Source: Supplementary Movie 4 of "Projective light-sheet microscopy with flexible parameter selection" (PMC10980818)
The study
The authors develop "props", a light-sheet method that optically sums a chosen sub-volume of a sample into one camera image. Its depth, axial position and viewing angle can be set, and the projected layer can be flat or curved. They try it on cultured cells, zebrafish and Drosophila embryos.

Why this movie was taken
It tests the curved mode on a living embryo. The layer, about 2 µm thick, follows a curved surface that is mapped onto a flat image, so this is neither a single flat optical section nor a whole-volume projection. The single greyscale channel is myosin-GFP: non-muscle myosin regulatory light chain tagged with FRB-GFP at its endogenous locus; brighter means more tagged myosin. Embryos were collected over 90 min, aged 90–120 min at 25 °C and mounted ventral side down on a glass-bottom dish; no drug treatment is mentioned. Oblique plane microscope, one image every 10 s, 95 ms exposure. One panel; printed clock (mm:ss) from 00:00 to 33:10; scale bar 50 µm.

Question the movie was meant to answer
What can be seen of the cells and the myosin signal across the curved embryo surface over time?

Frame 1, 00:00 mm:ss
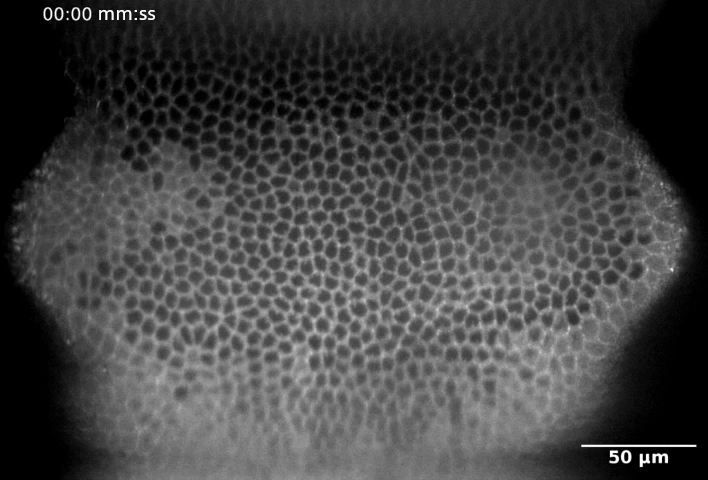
The system is a *Drosophila* embryo at the blastoderm stage, when nuclei that divided without cytokinesis lie in one layer beneath the plasma membrane. Known from other work, membrane furrows then grow inward between the nuclei and partition them into cells, with actin and non-muscle myosin II concentrated at the furrow tips. Later, myosin contracting at apical surfaces and cell junctions drives gastrulation. The tagged regulatory light chain therefore reports where contractile machinery accumulates; following it across the curved surface tests whether these local changes can be read throughout a whole epithelial sheet.

Here the blastoderm forms a fairly regular mosaic: myosin outlines most units in a continuous polygonal mesh, around darker centres that are probably nuclei excluding the cytoplasmic pool. Units lie about 7.5 µm apart and unbroken outlines separate them all. With eggs collected over 90 min and then aged 90–120 min, this fits the final nuclear cycle, probably with cellularization well advanced; the frame alone cannot show whether the units are already closed basally. The embryo shows no furrow or fold, and no band of strongly enriched myosin, so gastrulation has not visibly begun. Toward one end, the centres become nearly as bright as their borders, perhaps because the thin layer crosses cytoplasm above or below the nuclei there, so this difference need not mean more myosin.

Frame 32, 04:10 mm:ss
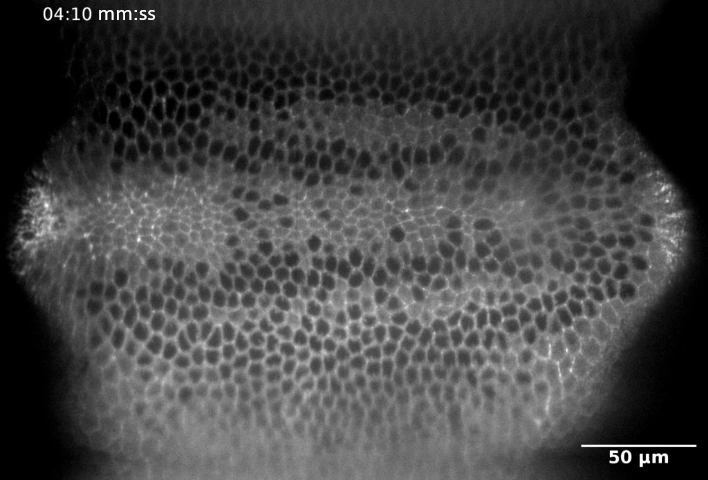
The embryo has probably begun gastrulation: cells along the midline facing the objective, likely the prospective mesoderm given the ventral-down mounting, are narrowing as a band while myosin builds up. Near one end, patchy myosin at the edge of the imaged surface strengthens from about 01:20 and gathers toward the midline. Beside it, junctions brighten around 02:50, their cells become smaller, and neighbours stretch toward them, suggesting they are being pulled. The opposite edge also gains myosin.

The sheet also compacts along its long axis: flanking cells toward either end shift by about 2–4 µm toward mid-embryo while those between stay put. In other embryos the contracting ventral tissue likewise shortens along this axis and pulls the polar caps inward [PMC9187723].

In other embryos, Rho-driven apical actomyosin constricts ventral cells and their nuclei move basally. That could explain why dark nuclear centres disappear along the band, though the fixed thin layer may simply cross the shifting tissue at another depth; two flanking strips lose theirs too. On one flank, myosin lines running across the long axis may mark the incipient cephalic furrow.

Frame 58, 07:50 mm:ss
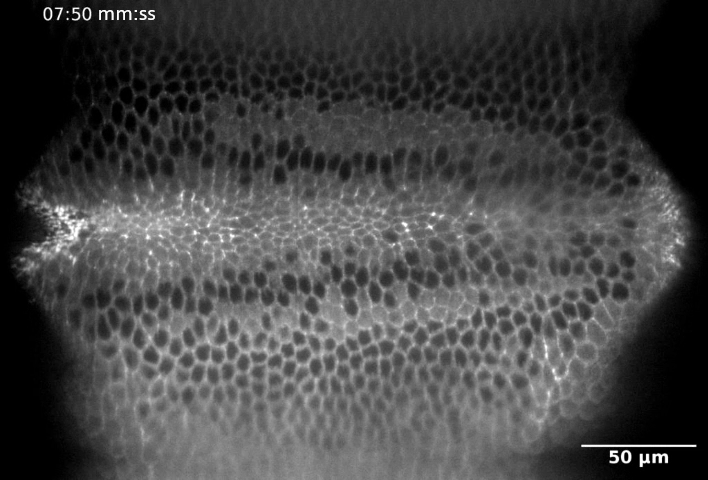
Apical constriction is now spreading along the prospective mesoderm. Myosin, first strongest near one end, gathers into bright junctional lines and foci that extend through mid-embryo, and most remaining dark nuclear centres leave the band. Its cells narrow across the midline more than along it, while flanking cells are drawn out toward them. In other embryos, myosin pulses ratchet apices smaller through a connected actomyosin network, and tension along the long axis resists shortening in that direction; the shapes here fit that, though pulses cannot be resolved. Individual midline cells remain visible, so no deep furrow has formed over most of the length.

At the strongly enriched end, the patch condenses and a notch opens, mainly after about 06:30, probably as tissue folds inward out of the imaged layer. The transverse myosin lines on one flank brighten and join, supporting an incipient cephalic furrow; if so, that end is anterior and the notched end posterior.

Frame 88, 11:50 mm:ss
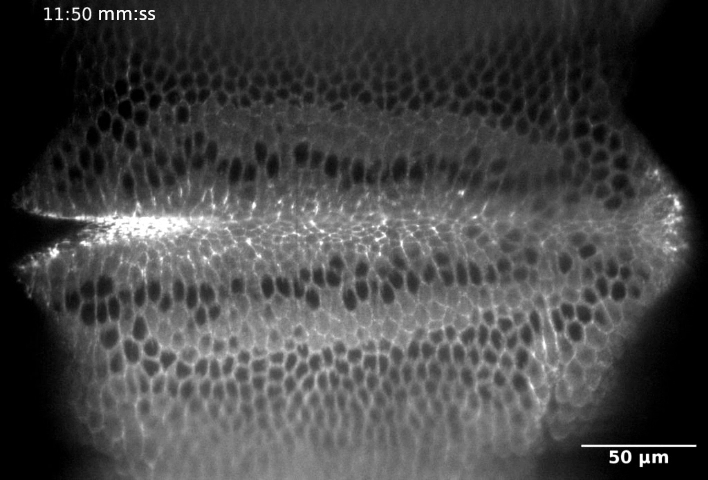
The prospective mesoderm is moving from spread-out constriction to local buckling, probably the start of ventral furrow formation, led by the presumed posterior. Just ahead of the notch, myosin builds across cell apices from about 09:10, forming a dense patch by 10:30 that lengthens along the midline; its apices become so crowded that most outlines merge. The notch extends behind it with one lip straightening into a myosin-rich edge, consistent with tissue folding below the imaged layer. Crowding of shrinking apices as well as new recruitment could raise the signal.

Farther along, mid-embryo cells remain resolvable, and constriction weakens toward the other end. Flanking cells stretch toward the midline, with bright myosin on junctions running the same way; this fits tension transmitted between cells, though force is not measured.

At the presumed cephalic furrow, transverse lines become parallel, then soften as a cleft appears at its lateral end, suggesting infolding there too and strengthening that identification.

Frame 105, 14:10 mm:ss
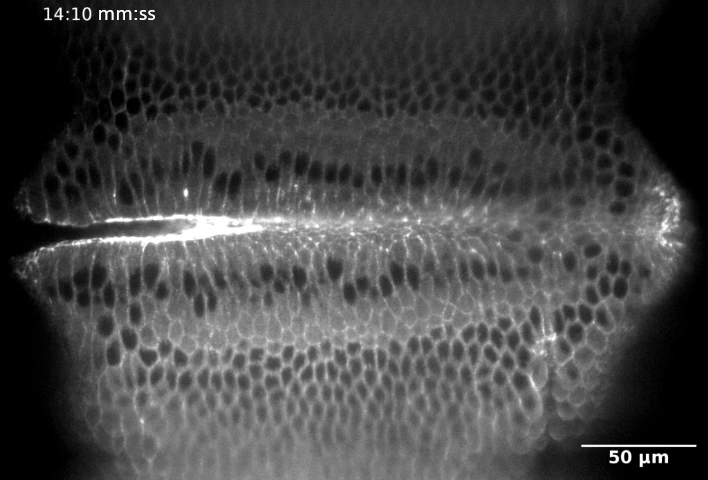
The presumed posterior ventral furrow has passed from crowding to clear invagination, and the fold is extending anteriorly. The dense apical patch first lengthens forward, then from about 13:10 its middle drops out of the imaged layer, leaving a dark groove between two myosin-rich lips. The groove's tip advances roughly 40 µm over the interval, mostly in the last minute. The lips probably show the apical surfaces of the inward-bending walls cut nearly edge-on, so their sharpness need not mean new recruitment. Toward the posterior end, the lips draw closer together.

Ahead of the groove, mid-embryo apices crowd into a narrower band and many outlines merge, while flanking cells lengthen toward the midline, consistent with being pulled by the mesoderm. Near the anterior end, cells still show nuclei and little constriction, so folding remains graded along the axis.

At the presumed cephalic furrow, parallel lines collapse into a short bright focus above the persisting lateral cleft, probably as tissue there folds deeper.

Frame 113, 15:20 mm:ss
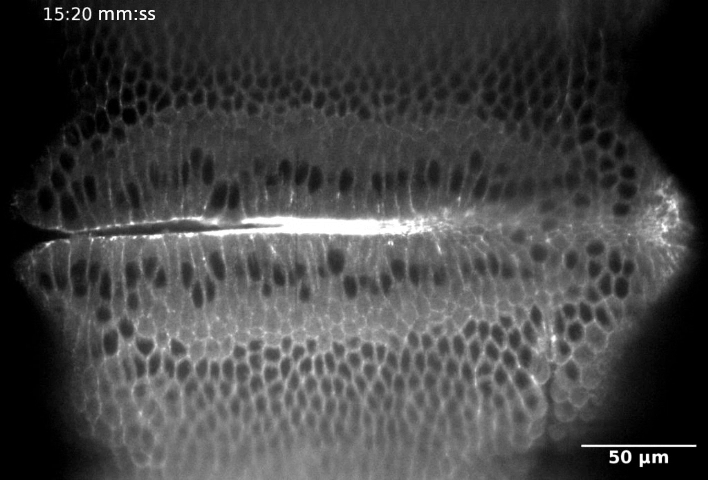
Ventral furrow formation has reached its rapid phase, with mid-embryo mesoderm going from resolvable constricted cells to a single, dense myosin-rich seam. The seam's leading edge runs about 70 µm anteriorly in 70 s, while the open groove behind it extends only about 40 µm, so crowding still precedes visible infolding. Flanking cells stay close to their axial positions, so this is not migration along the embryo; successive cells probably reach a shared mechanical tipping point, helped by tension from folded neighbours. Myosin concentrated by crowding and folding could account for much of the brightening, alongside recruitment.

Posteriorly, the lips nearly meet and their myosin edge thins and dims, probably because the most contractile apices have passed below the layer and less myosin-rich flanking cells now line the opening. On one flank, nuclei shift toward the groove as their cells are drawn in.

Anterior cells still keep nuclei and separate outlines. At the cephalic furrow, the myosin focus shrinks while the cleft persists, consistent with continued infolding.

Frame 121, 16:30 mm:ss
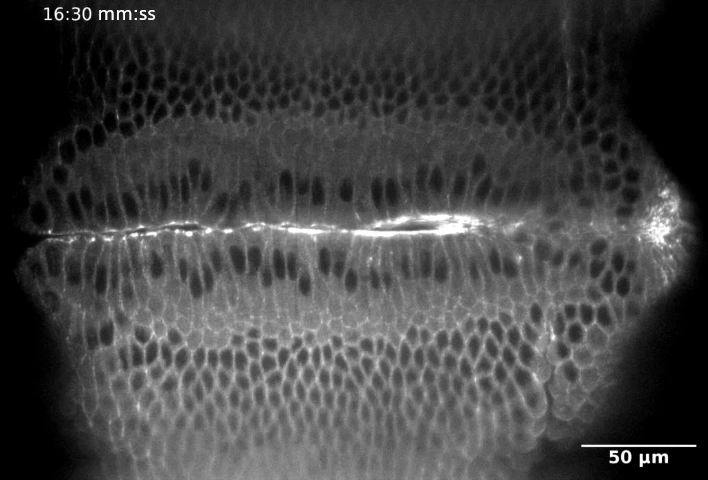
The ventral furrow is closing from the posterior while it still opens farther forward, so its stages lie in order along the embryo. The posterior lips meet almost completely. The mid-embryo myosin seam splits and thins into a beaded line, probably because the most constricted mesodermal apices have sunk below the layer and less myosin-rich flanking cells now face each other. Beads at roughly cell-width spacing may be junctional myosin at the lips. The dimming therefore need not mean that myosin has disassembled.

Anteriorly, the seam's front gains only about 20 µm in 70 s, slower than before. Behind it, a slit appears in the seam from about 16:10 and widens into a lens-shaped groove, repeating the crowd-then-infold sequence. Flanking cells stay stretched toward the midline; a few nuclei beside the seam fade as others appear, consistent with cells being drawn inward.

Near the cephalic furrow, midline cells remain largely unfolded. At the anterior edge of the imaged surface, myosin condenses into a tighter, brighter patch, much as it did earlier at the posterior edge. This edge lies only about 50 µm ahead of the cephalic furrow, which in other embryos sits near 65% of embryo length [PMC12527948], so the true pole is probably out of view; the patch may be the front of the ventral furrow or part of the anterior midgut primordium. The lateral cleft persists.

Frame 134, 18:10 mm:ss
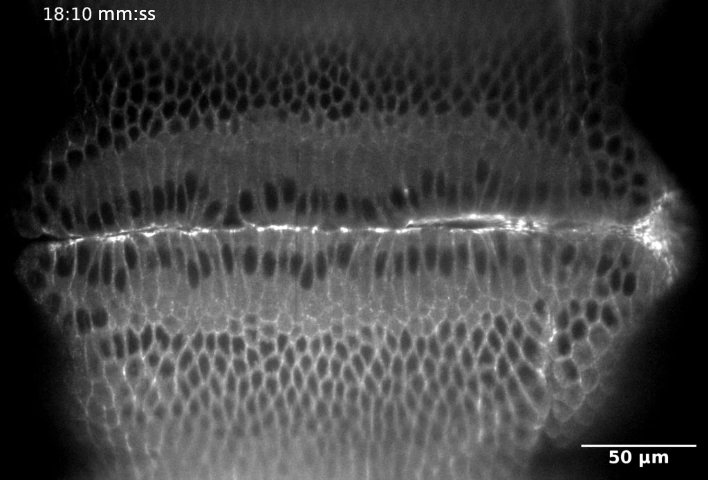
The ventral furrow is now closing like a zip toward the anterior, while its front nears the contractile patch at the anterior edge. The open lens-shaped groove shifts about 14 µm forward in 100 s: flanking cells meet at its rear as mesodermal apices drop out of the imaged layer ahead. Behind it, the posterior lips become one beaded myosin line, consistent with junctional myosin where the two sides meet. The bright seam's front gains about 20 µm, slower again, perhaps because anterior cells are less constricted.

As the flanks meet, the trunk starts to lengthen: flanking cells near the posterior shift about 2 µm backward while those near the cephalic furrow shift nearly as far forward, reversing the earlier compaction. In other embryos the axis begins to extend within about half a minute of the two sides of the mesoderm meeting [PMC4636290], so this is probably the onset of germ-band extension.

Between the seam's front and the patch, a thin myosin line forms along the previously unfolded midline, mostly late in the interval. The anterior patch becomes three-cornered and its outer part dims: one corner points along the midline toward the furrow, and the other two follow what are probably the lips of a new infolding. It could be the ventral furrow's front or the anterior midgut primordium.

Flanking nuclei come closer to the midline near the groove's closing end, fitting cells still being drawn in. The lateral cephalic cleft narrows, probably as its walls press together.

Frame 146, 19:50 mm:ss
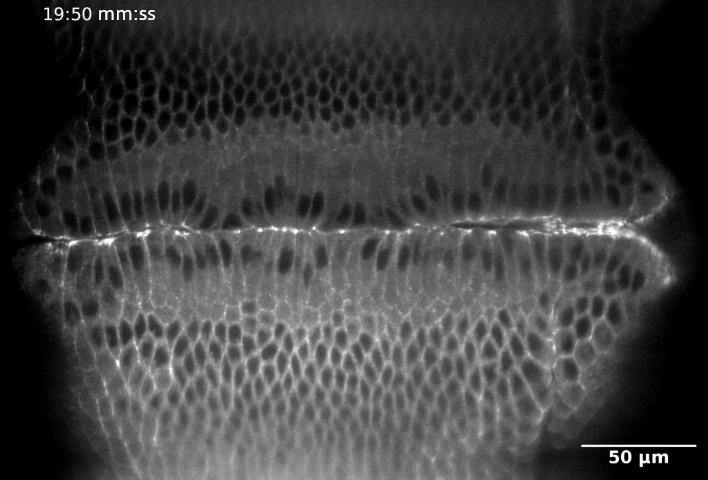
The anterior contractile patch is now probably folding inward and has joined the ventral furrow, so infolding tissue runs along almost the whole imaged midline. By about 18:50 the gap between furrow and patch becomes a dense, continuous myosin seam, as anterior midline apices crowd and bring in or recruit myosin. The patch loses its interior from the imaged layer, leaving a dark notch between two myosin-rich lips, while their junction retreats about 12 µm toward the furrow. The posterior edge showed the same order earlier: patch, notch, then lips. That fits one furrow reaching its front end, although the anterior midgut primordium could be part of it.

Behind, the zip-like closure continues: the open groove's rear advances about 19 µm in 100 s. The trunk keeps lengthening meanwhile, with posterior flanking cells moving about 3 µm backward and those near the cephalic furrow about 2 µm forward, so extension overlaps closure. Several flanking nuclei near mid-embryo fade from the layer while others press against the midline, fitting continued inward draw. At the posterior end, one lip flares outward with a thin myosin edge, probably where tissue bends out of the imaged surface. The cephalic cleft is now mostly a closed seam, its walls apparently pressed together.

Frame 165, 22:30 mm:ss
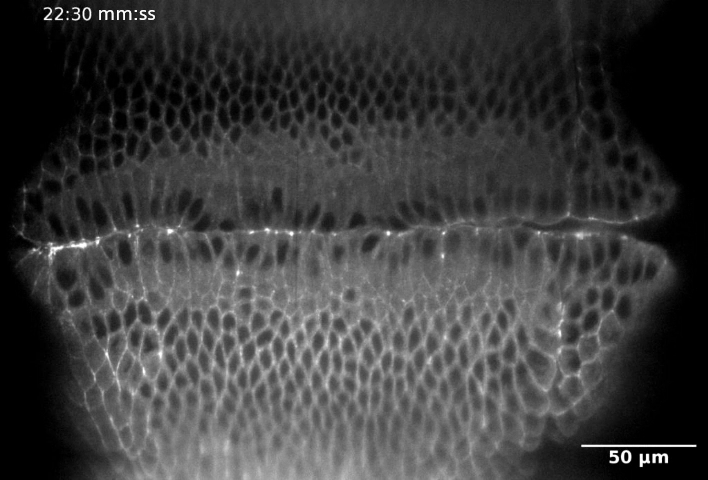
The anterior infolding has passed its contractile peak, and closure is catching up from behind. The dense anterior myosin seam splits into two lips by about 20:40–21:10, then dims along both. As at mid-embryo, its constricted apices have probably sunk below the imaged layer, leaving less myosin-rich walls, although some myosin may also be lost. The open groove's rear advances roughly 30 µm in 160 s, a steady pace.

At the posterior end, the remaining gap closes and myosin condenses into a bright streak with fine lines radiating into neighbouring cells, suggesting tension focused where the lips meet.

The cephalic furrow is probably reaching the ventral midline: on one flank, a thin transverse line now meets a kink in the lip, while on the other a beaded myosin seam persists and adjacent cells curve around it.

Germ-band extension is under way while the furrow closes: the trunk lengthens by about 1.5% per minute, its cells still stretched toward the midline and only about 7 µm wide along the axis. Some pairs of cells that were neighbours along the axis lose contact, so exchange is probably contributing. Posterolateral cells enlarge in outline, with bright, mostly transverse junctions, the orientation that shrinks during such exchange in other embryos.

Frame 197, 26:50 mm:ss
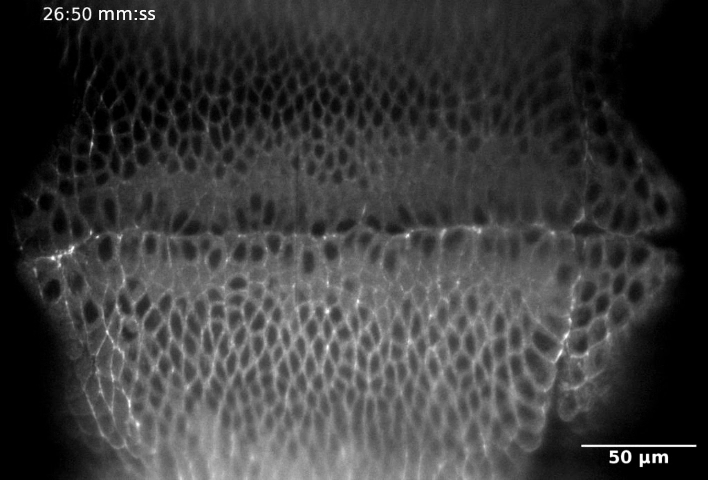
The embryo is moving from ventral furrow closure into sustained germ-band extension. By about 24:40 the flanking cells have met along nearly the whole trunk. The remaining gap persists as a small triangle where the cephalic and ventral furrows cross, while the lips ahead of it draw together. Midline myosin becomes patchier and the posterior streak shortens, suggesting that contractile load is easing there, although sinking junctions would look similar.

The trunk lengthens by a further 5–7%: posterolateral cells shift roughly 9 µm posteriorly, mid-embryo cells much less, while the cephalic furrow's midline end moves about 6 µm anteriorly. Its cells do not stretch to match, keeping an axial width near 7 µm. Instead, roughly a dozen tracked pairs on one flank that were neighbours along the axis separate, and new contacts form almost only between cells lying across it. This is the pattern of convergent extension by intercalation, although single exchanges are hard to follow by eye. Posterolateral junctions link into bright, mostly transverse myosin cables on both flanks; they may be shrinking junctions, or tension lines at the border of another domain. Posterior midgut invagination, which pulls on the germ band in other embryos [PMC4636290], could add to the extension.

On one flank, the cephalic furrow's beads join into a continuous seam and its lateral cleft widens, consistent with deeper infolding.

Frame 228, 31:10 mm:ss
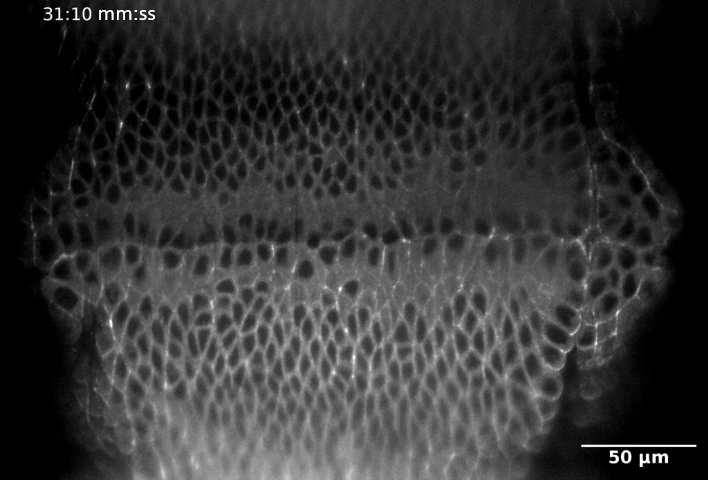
The posterior tissue is now bending out of the imaged surface, while closure nears completion at the head. On one posterior flank, the long myosin cables draw together by about 28:10; from about 29:00 a cleft opens beside them, deepens, and keeps a myosin-rich junction on its trunk-side lip, so at least some of these cables probably marked tissue about to fold. The posterior midline streak condenses into a star, then vanishes within a minute at about 29:00–29:50, leaving large cells in its place. Such abrupt loss suggests tissue moving out past the edge of the imaged surface or inward rather than myosin disassembly.

This fits continuing germ-band extension: the trunk lengthens by another 7–8%, posterior cells moving about 9 µm backward and those near the cephalic furrow about 7 µm forward, while axial neighbours keep separating.

Anteriorly, the triangular gap shrinks by about 29:00 to a cell-sized space ringed by myosin beads, and the notch at the anterior edge is later nearly shut as head cells meet. Trunk cells beside the cephalic furrow become rounder and bulge over its cleft; a similar cleft widens on the other flank. Midline myosin keeps fading posteriorly, consistent with a completed seam.

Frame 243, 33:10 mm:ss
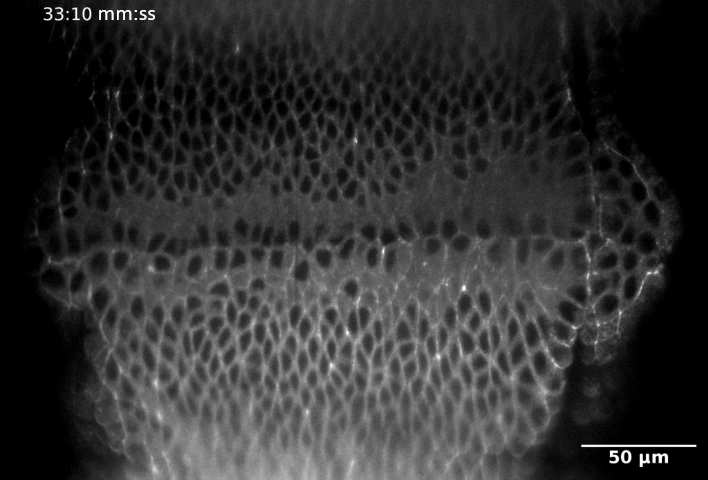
The embryo is in early germ-band extension, with the ventral seam closed along the trunk and its contractile load apparently easing. The trunk is stretching rather than drifting: posterior cells shift about 4–5 µm posteriorly in two minutes, those near the cephalic furrow about 3 µm forward, and mid-embryo cells hardly at all. It lengthens by about 2% per minute while its cells keep their narrow axial width and stay longest across the axis, so cell stretching cannot supply the length; continued neighbour exchange probably does, with any posterior pull adding to it. A large cell at the posterior edge of the imaged surface leaves the layer soon after 32:10 as trunk cells move up behind it.

Midline myosin, previously fading posteriorly, now weakens farther forward too, and more nuclei line both sides of the seam there. These cells are probably mesectoderm settling at the surface after the mesoderm is internalized.

At the cephalic furrow, one flank's cleft widens further while myosin persists where the furrow crosses the midline, around a small space that has not visibly sealed. Behind the opposite cleft's head-side lip, the grid of myosin-rich junctions breaks up and dims, probably as tissue tilts out of the layer.

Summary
The embryo turns local myosin contraction into tissue folding. Myosin II gathers on apices and junctions, and connected cells narrow and probably pull on their neighbours until the sheet buckles. At 00:00 the blastoderm is a nearly regular mosaic, probably late in cellularization. By 04:10–07:50 the prospective mesoderm constricts, strongest toward the presumed posterior, flanking cells stretch toward it and the sheet compacts along its axis. The ventral furrow opens there first (11:50–14:10). Its dense myosin front then runs forward about 70 µm in 70 s (to 15:20), and flanking cells meet behind it like a zip. Its front end, perhaps with the anterior midgut primordium, infolds from about 18:50 to 22:30. The cephalic furrow develops from transverse myosin lines into clefts on both flanks. As the flanks meet, from about 16:30, the trunk begins to lengthen, by roughly 30% by 33:10; its cells do not stretch along the axis but change neighbours, as in germ-band extension. By about 29:00 the last triangular gap, where the furrows cross, has shrunk to cell size. Midline myosin fades as nuclei line the seam. Much of the dimming probably reflects apices sinking below the layer.

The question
The movie answers this clearly for cell outlines, tissue movements and the main myosin patterns, but only partly for mechanism. At 00:00 myosin outlines cells, around dark probable nuclei, across much of the curved surface. At 11:50 one view holds graded constriction along the midline, stretched flanking cells and the early cephalic furrow. At 16:30 posterior closure, mid-embryo opening and the anterior patch appear together; 22:30 and 33:10 show closure and trunk extension. The thin layer does not follow tissue inward, so sinking resembles myosin loss, and nuclei vanish when depths differ. Lateral margins are blurred, the dorsal side and probably both poles are unseen, apical pulses were not resolved, and neighbour exchange shows better in tracked contacts than by eye.

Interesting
1. The furrow front sped up, then slowed toward the head (about 57, 19 and 13 µm/min between 14:10 and 18:10). Cells may reach a shared mechanical threshold, or follow pre-patterned timing. The change in pace is well supported; its cause is not. In other embryos the furrow forms first at mid-embryo and spreads to both poles although myosin and constriction are uniform along the axis [PMC9187723], and folding no longer needs contractility once past a transitional stage [PMC8896829]. Here constriction is itself graded. Cutting tissue ahead of the front, or blocking Rho only there, would show whether pulling from folded neighbours is needed.

2. Beaded myosin marked the closing seam at roughly cell-width spacing (16:30–22:30), then faded. It may help opposing mesectoderm cells seal, or be residual junctional myosin. I am moderately sure of the pattern and unsure of its function. Imaging E-cadherin with a mesectoderm marker and ablating single beads would test this.

3. Flanking strips without visible nuclei appear by 04:10 and lie closer to the midline by 33:10. Nuclei may shift in depth as cells stretch, or the layer may cross cells differently; I cannot separate these. Full three-dimensional stacks with nuclear and membrane markers would.

